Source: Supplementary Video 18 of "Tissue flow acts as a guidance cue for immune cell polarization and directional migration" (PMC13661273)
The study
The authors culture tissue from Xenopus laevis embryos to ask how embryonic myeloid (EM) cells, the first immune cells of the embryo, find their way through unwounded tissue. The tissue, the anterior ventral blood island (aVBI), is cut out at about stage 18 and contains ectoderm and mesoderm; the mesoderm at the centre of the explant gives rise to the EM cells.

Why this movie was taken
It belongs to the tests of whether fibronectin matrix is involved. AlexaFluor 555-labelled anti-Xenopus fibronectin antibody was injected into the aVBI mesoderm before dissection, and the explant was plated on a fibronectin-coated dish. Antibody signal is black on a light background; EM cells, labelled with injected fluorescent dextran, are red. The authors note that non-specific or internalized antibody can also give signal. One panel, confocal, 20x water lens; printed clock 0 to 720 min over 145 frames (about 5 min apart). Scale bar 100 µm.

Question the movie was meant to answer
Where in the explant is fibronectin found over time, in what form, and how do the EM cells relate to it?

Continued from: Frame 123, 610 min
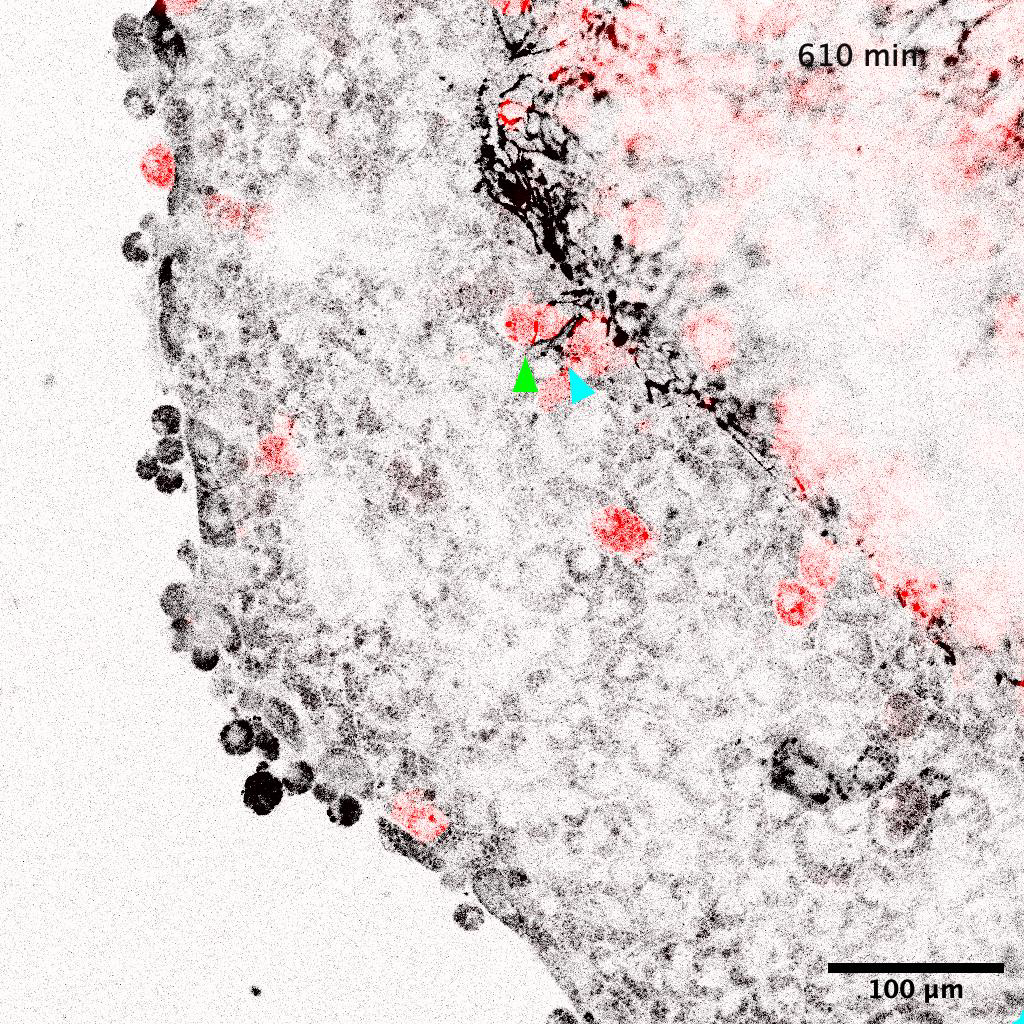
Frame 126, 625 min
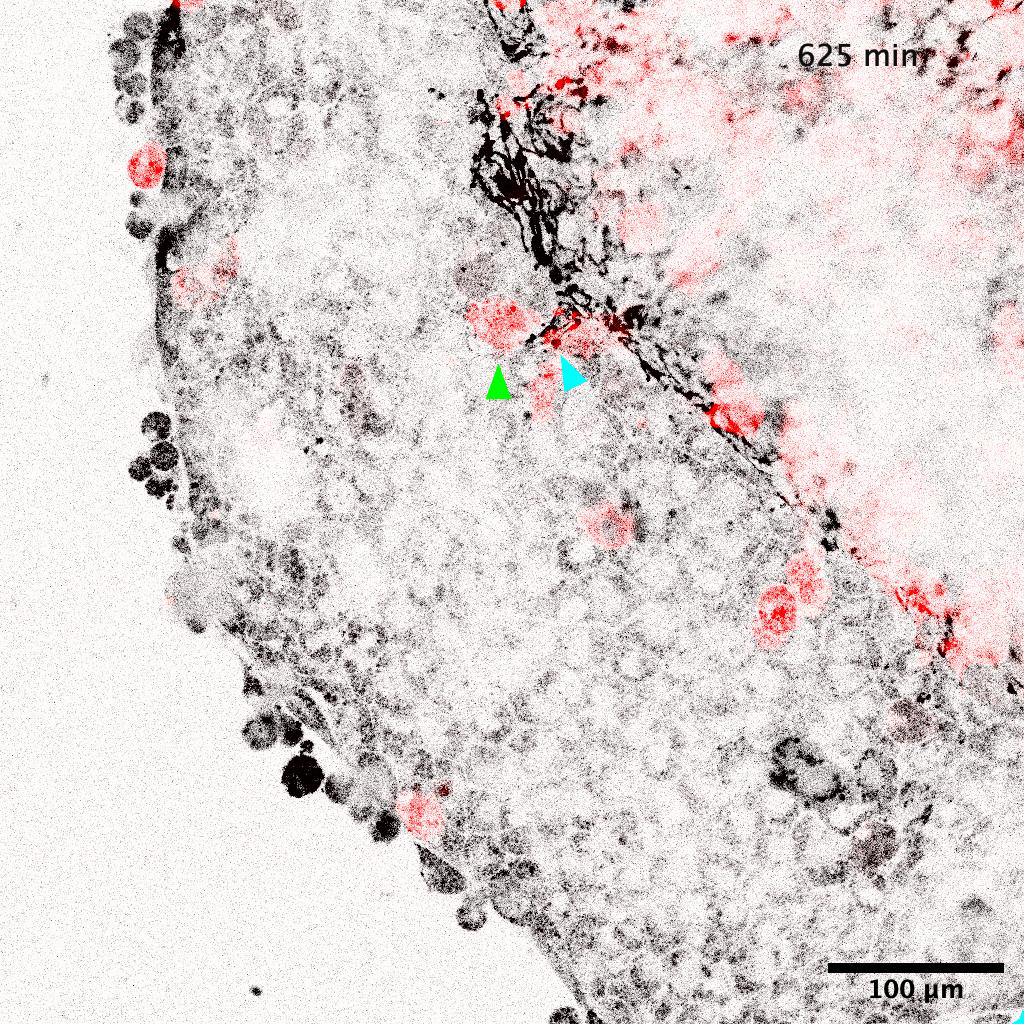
One of the two arrowed EM cells has now almost cleared the fibronectin mesh. Its inner and outer parts merge into one broad body by 615 minutes, with the constricting strand now at its rear, supporting a single constricted cell. It then holds its position until about 620 and moves about 15 µm outward by 625, leaving only a tapered rear touching the strands. This stall and slip probably reflects squeezing through a tight gap.

The arrowed neighbour is no longer round: it extends a bright front outward between the strands, behind the first cell, perhaps using the same opening. The splayed star collapses into short, compact pieces here, while strands farther along the boundary straighten beside a newly bright EM cell, probably under renewed tension. The EM cell in the upper loops stays among the strands and does not emerge, so crossing there is not confirmed.

Ahead of the mesh, the cell that crossed the upper loops at 540 minutes dims but keeps moving, about 40 µm closer to the margin, still without visible fibrils. The lower-left margin retracts about 20–25 µm, and one marginal cell appears pale and swollen.

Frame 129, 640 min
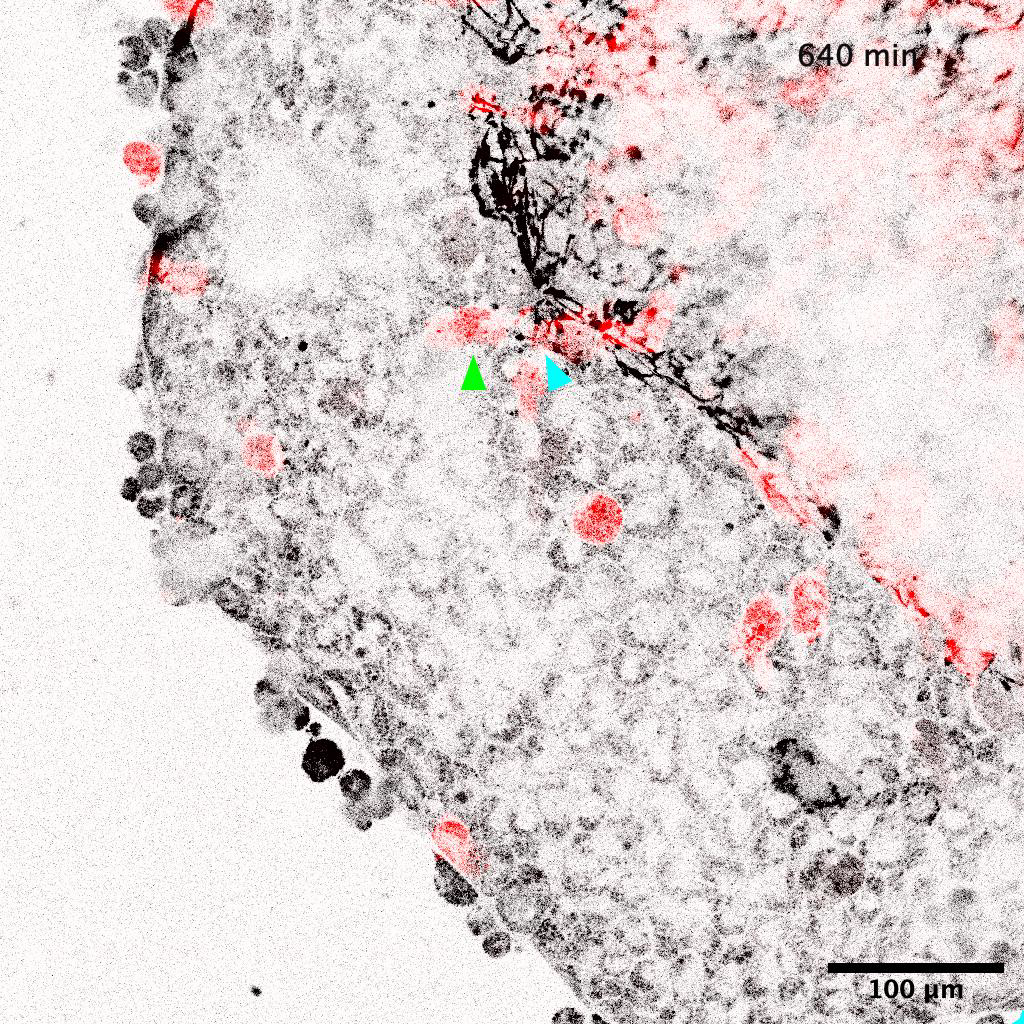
The leading arrowed EM cell has now broken free of the fibronectin mesh and resumed ordinary crawling. It barely shifts at 630 minutes, sends a process outward by 635, then pulls off the strands, its body ending about 20 µm further into grain-only sheet. The strands do not trail after it. Its arrowed neighbour still sits among them with little net progress, so one cell's exit has not simply opened the way for the next.

The cell that crossed the upper loops at 540 minutes now reaches the outer margin and meets an antibody-dense marginal cell there. Since 530 minutes it has covered roughly 225 µm net, about 2 µm per minute, without a visible fibronectin track.

At the inner boundary, another EM cell appears to stretch along the fibronectin line, reaching roughly 45 µm by 640 minutes. This could be guidance, though confinement by the interface is equally plausible. Higher up, dextran enters the gap between two mesh clusters, perhaps a cell probing for passage, while the loops below tighten into straighter strands, suggesting traction.

The boundary pair separates from the interface by about 12–15 µm. The lower marginal EM cell slides about 25 µm and flattens against the edge, which retracts another 10–15 µm nearby.

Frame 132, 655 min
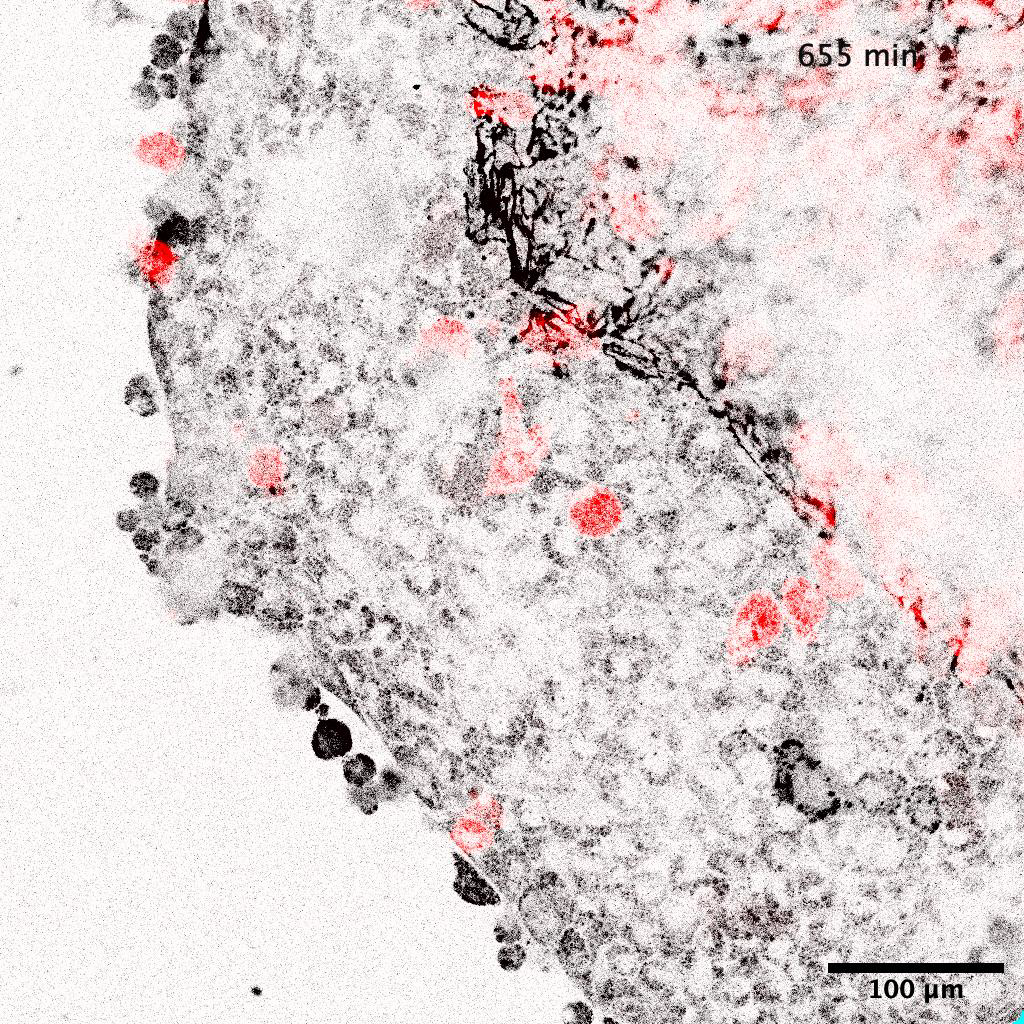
A second EM cell has probably left the lower mesh, and again the fibronectin stays where it is. Dextran at the mesh broadens outward at 645 minutes and streams away from it at 650, while a faint EM cell already waits just outside. By 655 the two lie together in grainy sheet, about 30 µm clear of the strands, so their outline should not be read as one tapered cell. Bright dextran remains among the strands, and fibrils fan out behind the newcomer where more dextran had been. The first arrowed cell drifts about 15 µm and dims.

Along the boundary, the stretched EM cell draws up toward the end of the fibronectin line by 645–650, and dextran then bulges outward there, behind the stationary pair. It may follow the line briefly, then exit where fibronectin is sparse. The thread it vacated looks straighter and more continuous.

Sheet cells now carry more strongly labelled granules than 15 minutes earlier. These stay punctate, which fits internalized antibody better than new fibrils.

Higher up, the dextran between mesh clusters spreads without crossing. The lower-left margin retracts another 10–13 µm, apparently carrying its EM cell inward.

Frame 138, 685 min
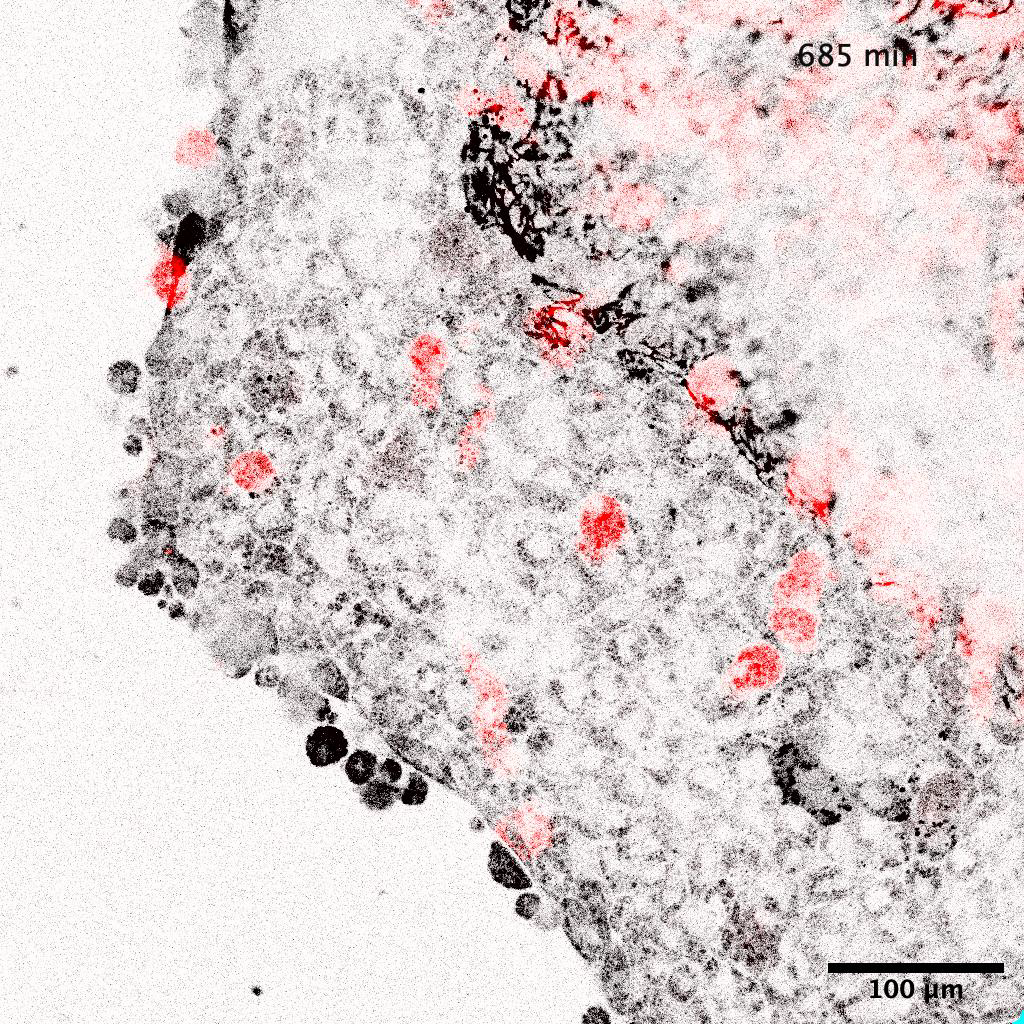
EM cells are now separating and moving at very different speeds, and the fastest run so far occurs without visible fibronectin fibrils. The two cells outside the lower mesh are clearly apart by 660 minutes; which of them is the newcomer cannot be told after they overlapped. The front cell elongates and travels roughly 120 µm toward the lower margin between 660 and 685 minutes, close to 5 µm per minute, while the rear one shifts only about 25–30 µm over the whole interval. Both cross the same grainy sheet, so the difference probably reflects polarity, adhesion or confinement rather than a visible track.

Bright dextran still sits in the lower mesh, laced with strands, so another EM cell probably remains caged there. The deposit condenses, and a gap opens between its upper and lower parts, suggesting local traction.

Along the boundary, another EM cell lengthens against the fibronectin line by 670 minutes, then rounds up while still touching it. Guidance and confinement remain possible. Farther along, a third cell pulls clear behind the pair, forming a short queue, consistent with a shared exit point.

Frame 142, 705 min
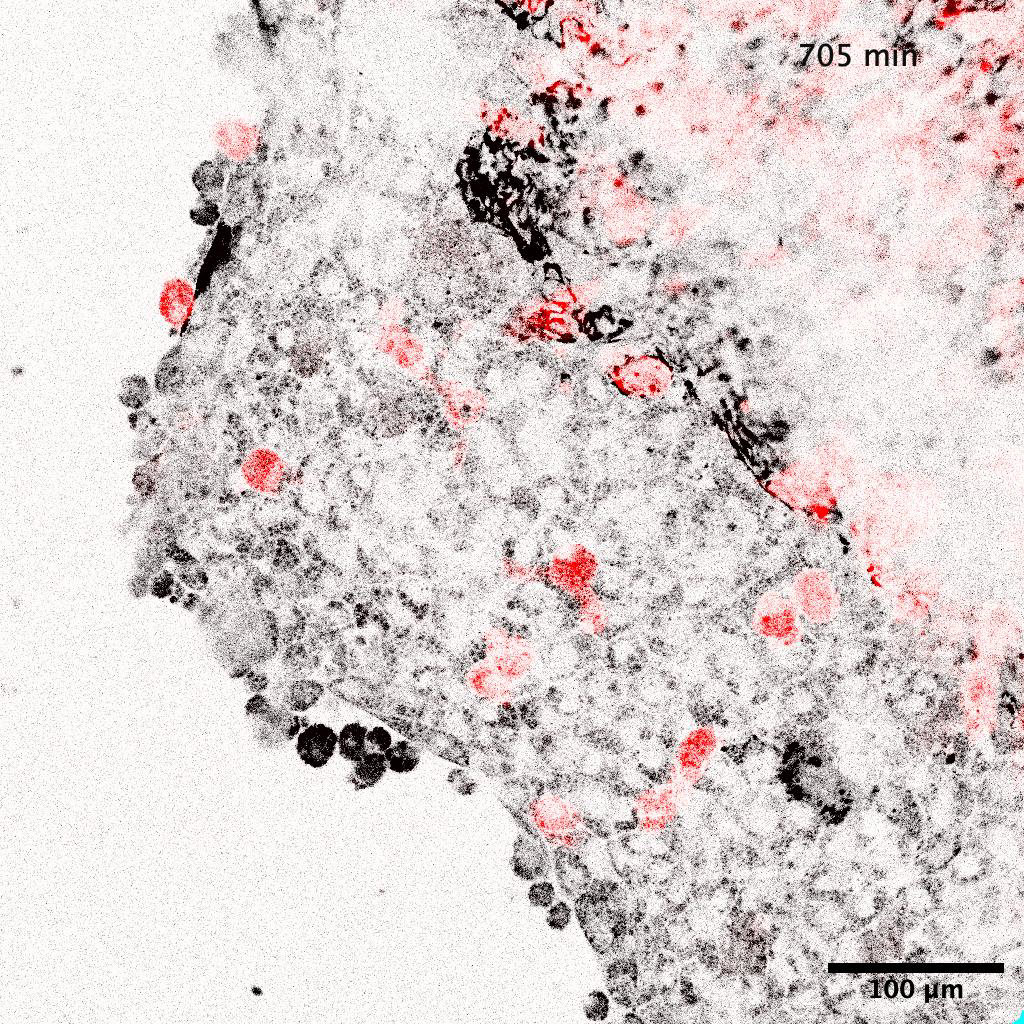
Another EM cell is moving along the boundary fibronectin, but whether it has crossed is unclear. The cell that had rounded up against the line at 685 minutes stretches along it by 695, then draws together by 705, about 40 µm away. A stronger strand lies on its inner side and a thinner, less continuous one on its outer side, so it seems held between layers of matrix. Fibronectin may guide or confine that stretch. The next EM cell at the lower mesh pushes a bright front outward yet stays laced in strands.

In the grain-only sheet, the queue's leader extends a large lobe and pulls its body about 55 µm outward while its two followers barely move. The previous fast runner broadens by 690 and backs up roughly 25 µm. The cell that left the boundary around 440 minutes, which has stayed within about 25 µm of one spot since 545, wakes up and sprouts two diverging processes by 705, consistent with competing fronts. These reversals fit internal polarity changes better than a fixed track.

A looped strand now bridges the gap in the deposit, while the upper margin retracts 15–20 µm, carrying its rounded EM cell inward.

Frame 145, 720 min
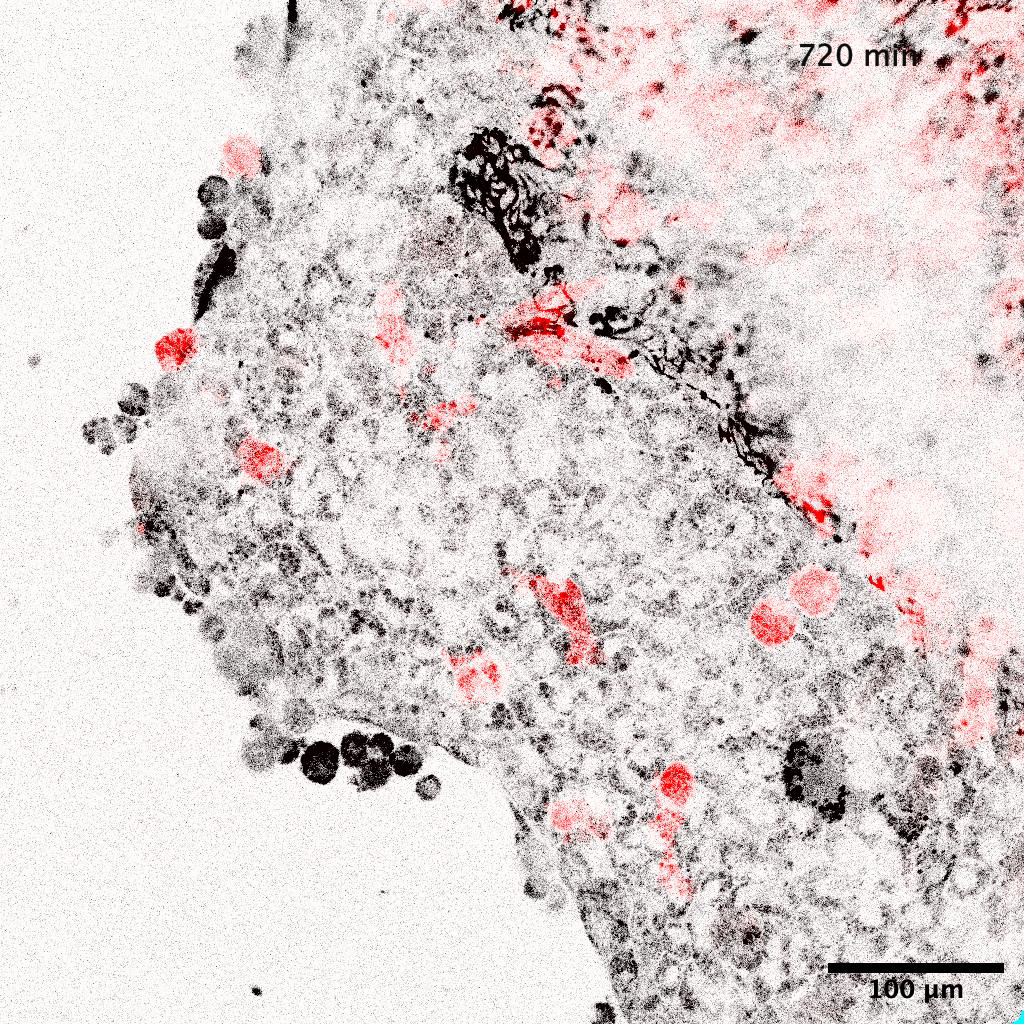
EM cells end the movie still dispersing through sheet without visible fibronectin fibrils, while the matrix stays at the inner boundary. The cell between the boundary strands holds nearly still until 715 minutes, then its dextran abruptly forms a strip about 55 µm long, continuous with the cell caged in the lower mesh. It may have swung back along the boundary, or the caged cell may have reached it; strands still lace the mesh end.

Farther out, the cell with two diverging processes shifts about 20 µm along the lower one while the other shrinks to a faint remnant, as if one front had won. The queue's leader rounds up about 25 µm onward behind a faint narrow extension, which could be another cell; its followers stay round and nearly still.

The upper deposit opens into loops beside an antibody-speckled EM cell on its inner side, perhaps after uptake. The deposit is still in the place where it formed, a dense strip at the boundary. Overall, fibronectin behaves more like a deformable, crossable boundary than a track, although very fine matrix cannot be excluded.

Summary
The explant spreads over its coated dish while embryonic myeloid (EM) cells leave the mesoderm and disperse through the surrounding sheet. At 0 min the antibody marks mostly puncta and a short broken line. By 120–215 min fibronectin appears as strands at a probable ectoderm–mesoderm boundary, as expected if cells pull it into fibrils, though flattening may also bring existing deposits into focus. The strongly labelled area of the main deposit then grows unevenly, about fourfold from 180 to 655 min, and shrinks by roughly a fifth by 720 min, while it opens, condenses and fans out without moving into the sheet. EM cells gather there and leave from about 255 min. They cross the sheet by repeated extension, body retraction and turning; the fastest covers roughly 120 µm in 25 min (660–685 min). One departing cell briefly tugs a strand outward (365–385 min). Others squeeze through: one crosses the upper loops by 540–545 min and reaches the outer margin by about 640 min, and another stalls at the lower end before pulling free by 640 min. Mesoderm inside the boundary slowly brightens in dextran and antibody, probably settling into focus. The outer margin spreads mainly before about 345 min and later retracts in several places.

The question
The movie answers this partly. Fibronectin strands, loops and threads concentrate at the inner boundary of the sheet, clearly at 345, 520, 625 and 720 min, and accumulate there. The sheet itself shows only grain, puncta and antibody-laden cells; its granules become denser after about 520 min and most after 640, which may reflect non-specific or internalized antibody. EM cells touch, part and cross the boundary matrix (530–545 and 560–640 min), and some briefly run along it (640–705 min), where guidance and confinement cannot be separated. Strands lying over EM cells take on the dextran colour, so they are easily mistaken for cell processes. Beyond the boundary EM cells move on different headings without visible fibrils. This argues against a fibrillar fibronectin track, but one optical section cannot exclude very fine matrix, unlabelled matrix or the dish coating, and nothing here tests whether fibronectin is required.

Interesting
1. The boundary matrix may act as a gate. An EM cell sits in a collar of strands, is pinched, stalls, then slips free (560–640 min), whereas another crosses the upper loops in about 15 min; others queue at one spot (by 685 min), suggesting shared gaps. In zebrafish skin, macrophages pass existing holes in collagen within 5–30 min but can sit in the matrix for up to 120 min (PMC6581915), so both routes are plausible here. I am moderately confident about squeezing, less so about shared gaps. Volumetric imaging with nuclear labels, and locally cutting or blocking fibronectin assembly, would test both.

2. The deposit repeatedly gathers and fans out without moving into the sheet (395–465 min and later), and a strand pulled out by a departing cell springs back (by 385 min), suggesting elastic matrix under pull from boundary tissue or EM cells. Confidence is low to moderate because focus contributes. Imaging myosin alongside fibronectin in 3D, inhibiting contractility and removing EM cells would help identify the source.

3. EM cells in similar, grainy sheet stall, run, reverse or form two fronts (655–720 min), and one that stayed near one spot from 545 min repolarizes at about 700, suggesting internally driven polarity or local confinement by sheet cells. I am confident about the behaviour but not the cause. Actin or PI3K reporters with labelled sheet-cell membranes would show whether fronts arise spontaneously or follow gaps between cells.

